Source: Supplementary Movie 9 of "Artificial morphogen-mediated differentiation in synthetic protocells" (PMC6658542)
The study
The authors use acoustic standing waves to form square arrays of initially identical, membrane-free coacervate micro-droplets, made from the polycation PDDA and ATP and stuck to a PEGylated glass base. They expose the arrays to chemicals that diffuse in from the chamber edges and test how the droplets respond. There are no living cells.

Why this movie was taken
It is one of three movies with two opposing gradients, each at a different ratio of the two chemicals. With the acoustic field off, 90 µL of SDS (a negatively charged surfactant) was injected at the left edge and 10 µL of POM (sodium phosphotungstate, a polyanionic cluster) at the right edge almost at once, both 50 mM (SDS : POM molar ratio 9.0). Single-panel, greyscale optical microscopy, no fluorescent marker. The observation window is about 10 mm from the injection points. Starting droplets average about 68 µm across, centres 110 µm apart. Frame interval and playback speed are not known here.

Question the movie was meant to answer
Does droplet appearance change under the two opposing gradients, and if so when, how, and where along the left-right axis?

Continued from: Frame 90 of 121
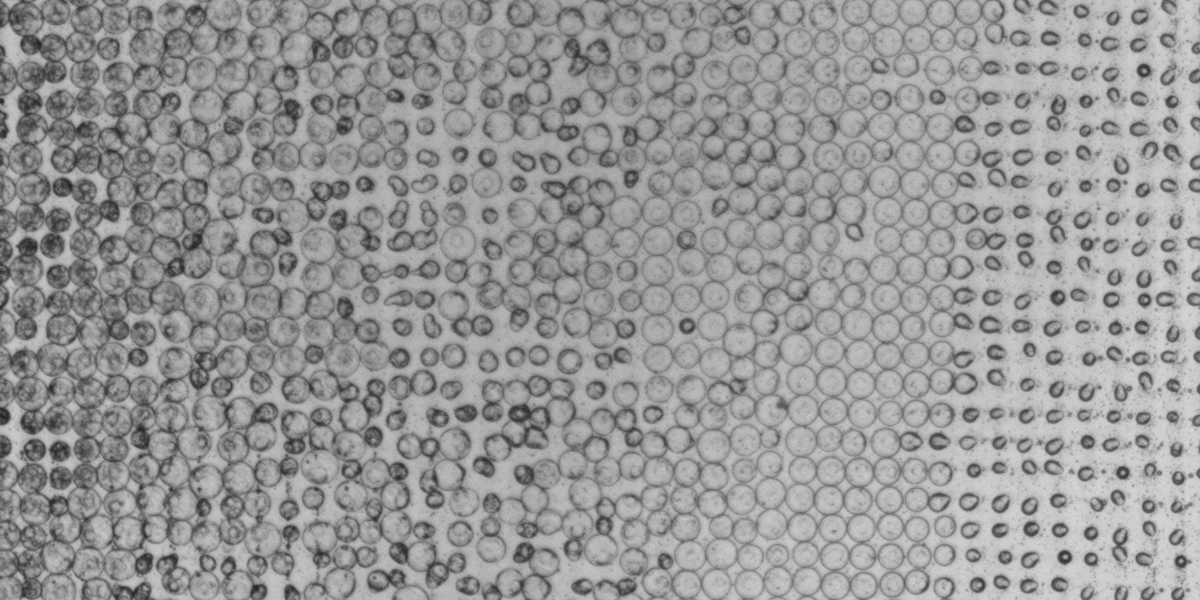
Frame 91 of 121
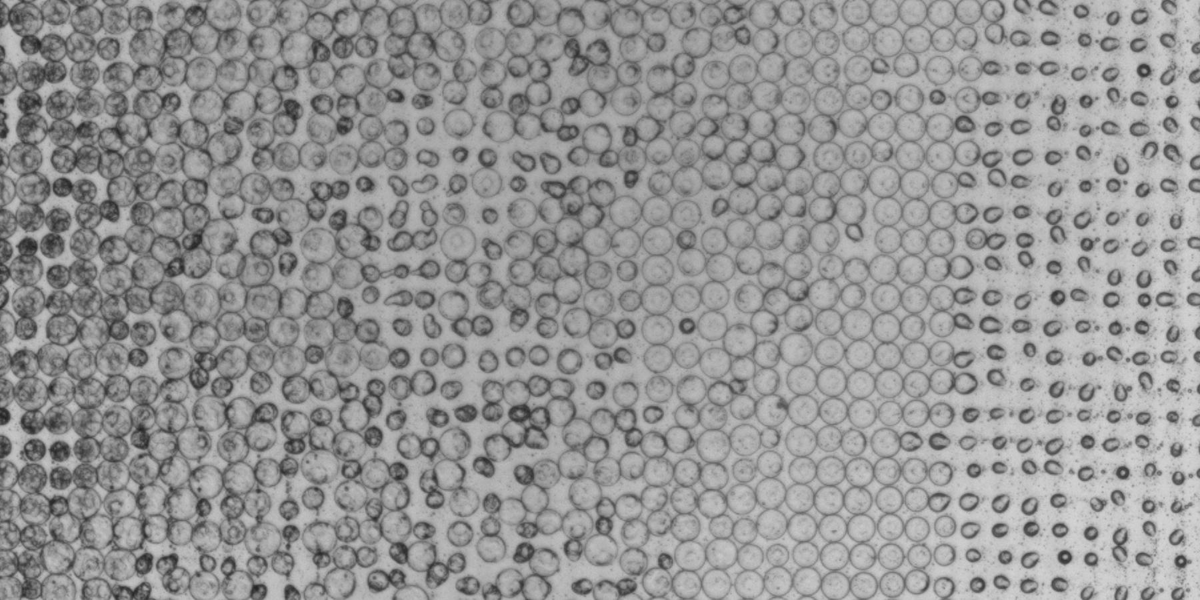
The protocells again show no visible change over this single-frame step: the border on the POM side, the packed band and the mixed region near the SDS edge all keep their forms. Near the SDS edge, individual strands and pockets sit in the same places inside their hosts, so the internal network shows no sign of flowing or merging, though one frame is too short to rule out slow coarsening.

The contacts between bodies add a clue to why swelling stopped. Most touching protocells, here and in the expanded band, stay nearly circular and do not flatten into facets, as soft bodies pressed hard together would. They therefore probably push on one another only weakly, which makes crowding a less likely brake than I suggested earlier. A stiff skin, or a spent osmotic difference in the most inflated bodies, remains the better explanation; these images cannot separate the two.

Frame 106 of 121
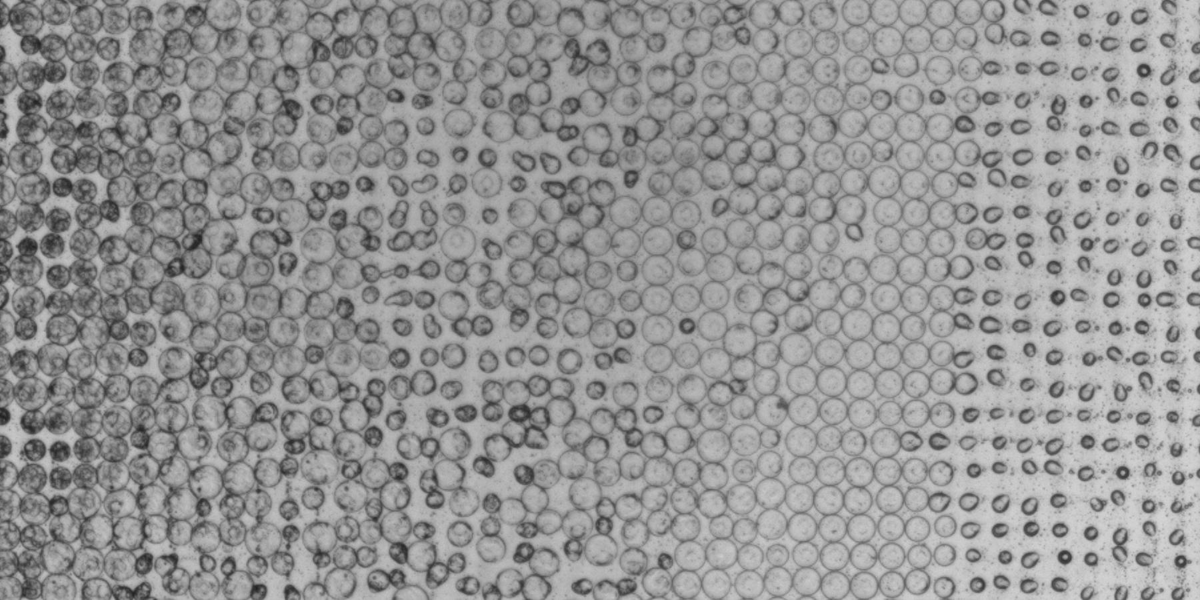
Most protocells hold their forms over this longer interval, so the plateau is real on the movie's timescale: earlier, between frames 29 and 44, a similar number of frames was enough for the central bodies to inflate. The border toward POM stays put, the thin-necked body in the centre neither retracts nor pinches off, and most strands near the SDS edge keep their pattern. That supports set, solid-like material.

A few compact dark bodies are exceptions. One near the SDS edge and one in the lower centre open pale lumens gradually, the second within about ten frames. Water uptake is therefore not exhausted everywhere; these late starters probably had the densest interiors, and their opening shows that the bath can still drive the change when the body permits it.

The expanded band adds that no inflated body visibly bursts, shrinks or fuses, so its skins probably rest near osmotic balance instead of straining toward rupture. Many of its remaining faint inner rings also persist, so whatever residue or glass contact they mark is lost slowly, if at all.

SDS and POM are probably still spreading, since diffusion over millimetres is slow. If so, the zones mainly record which anions arrived early, and do not track current concentrations.

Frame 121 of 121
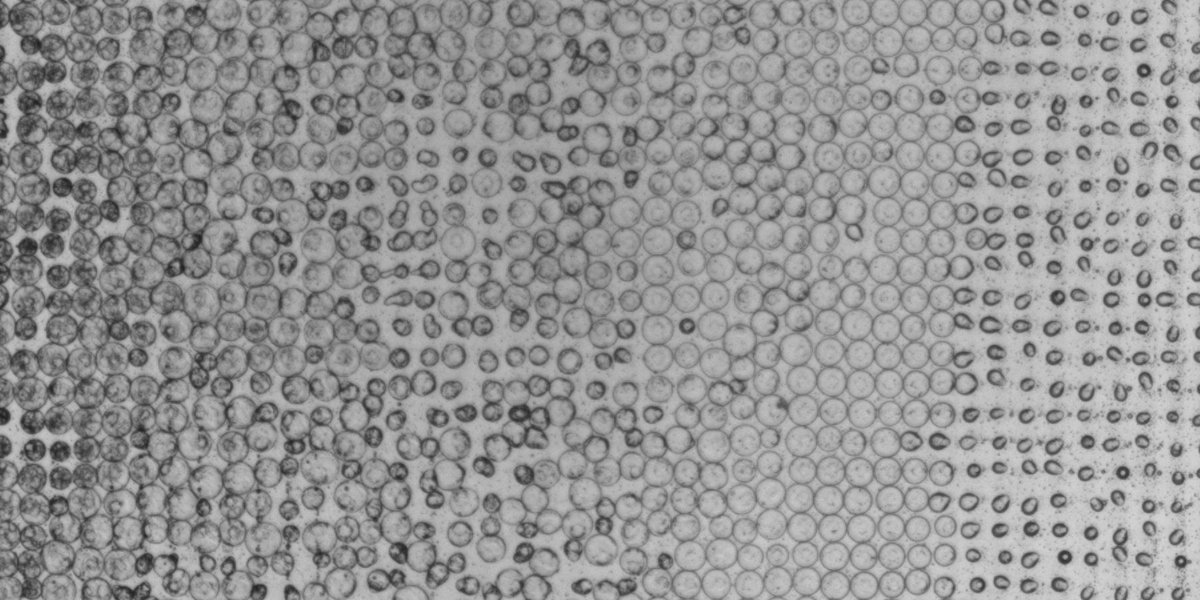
The array ends in the zones it had already set. Most protocells keep their sites, sizes and outlines, the border toward POM does not move, and the thin-necked central body persists, again pointing to set, solid-like material. The exceptions lie in the SDS-side third, where a few compact bodies go on opening pale lumens to the last frame. Late opening there fits the idea that density near SDS delays water uptake, and does not always prevent it.

Initially similar droplets have therefore ended as dense or foam-like bodies near SDS, a mixed population through the centre, a band of inflated thin-walled bodies, and small thick-rimmed teardrops nearest POM. Probably local anion dose and arrival order set how much each droplet swelled before its structure locked.

The other mixtures support a role for the SDS : POM ratio. Here the border lies about four-fifths of the way across from the SDS side; at a ratio of 2.3 (Supplementary Movie 8) the packed, inflated band ends within the SDS-side two-fifths, and at 1.0 (Supplementary Movie 10) no such band forms. POM therefore probably sets the border, though its entry into each body is still inferred.

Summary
Each protocell is a liquid droplet held together by positive PDDA and negative ATP, so anions diffusing in can compete with ATP and rebuild it. In frame 1 most droplets are clear and round on their lattice, with two small central clusters already mottled. By frame 12 the centre and much of the SDS side have turned turbid, probably as PDDA condenses with incoming anions. By frame 17 many droplets have slipped from their sites and split into a dark mass and a pale lobe. From about frames 22 to 59 they clear and take up water, probably by osmosis, while darkening and bulging spread toward POM, darkening reaching the last columns by about frame 44. Swelling slows by frame 74 and nearly stops by frame 89, but a few compact bodies near SDS keep opening to frame 121. The zones persist, probably because stiff skins or gel-like interiors lock most bodies' structure. Frame interval is unknown, so real durations cannot be given.

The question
Yes: appearance changes strongly, and differently along the axis. Darkening starts in the centre, spreads over the SDS side by frames 12 to 17, and reaches the POM side last. By frame 59, and still at frame 121, dense or foam-like bodies lie near SDS, a mixed population through the centre, a band of inflated, thin-walled bodies POM-side of centre, and small, thick-rimmed, often teardrop-shaped bodies nearest POM, beyond a sharp border. The movie answers when, how and where clearly, apart from absolute time. The cause needs the companion movies: SDS alone makes droplets dark while they mostly stay round in place, whereas POM alone makes rings and two-part capsules, and reacts first far from the POM inlet. Bulging and hollowing here therefore probably need POM as well as SDS; order of darkening does not identify the anion, and true membranes cannot be seen.

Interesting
First, swelling changes across one or two columns at the POM border (frames 59 to 121), although diffusion alone should give smooth gradients. Droplets on its two sides began within a few per cent in size, and the inflated band shrinks toward SDS at a ratio of 2.3 and is absent at 1.0, so a threshold in SDS : POM ratio is likely. In related work POM clusters give contracted vesicles near the inlet and swollen ones farther away (PMC6941959). I am confident of the border, moderately so of POM as its cause. Test with uniform baths of graded SDS : POM.

Second, many of the central bodies that reacted earliest stay small and lobed while later reactors inflate (frames 17 and 121). Early, low-dose exposure may set a skin that resists later swelling, a kind of chemical memory. Moderate confidence; uneven flow may contribute. Test by giving a brief weak pulse of either anion before full exposure.

Third, necks and tapered shapes mostly neither round up nor retract (frames 59 to 121), so the material is probably solid-like, although one teardrop at the border does slowly round and swell. Fairly confident. Test by micropipette aspiration, or by photobleaching labelled PDDA, which would also show where it went.

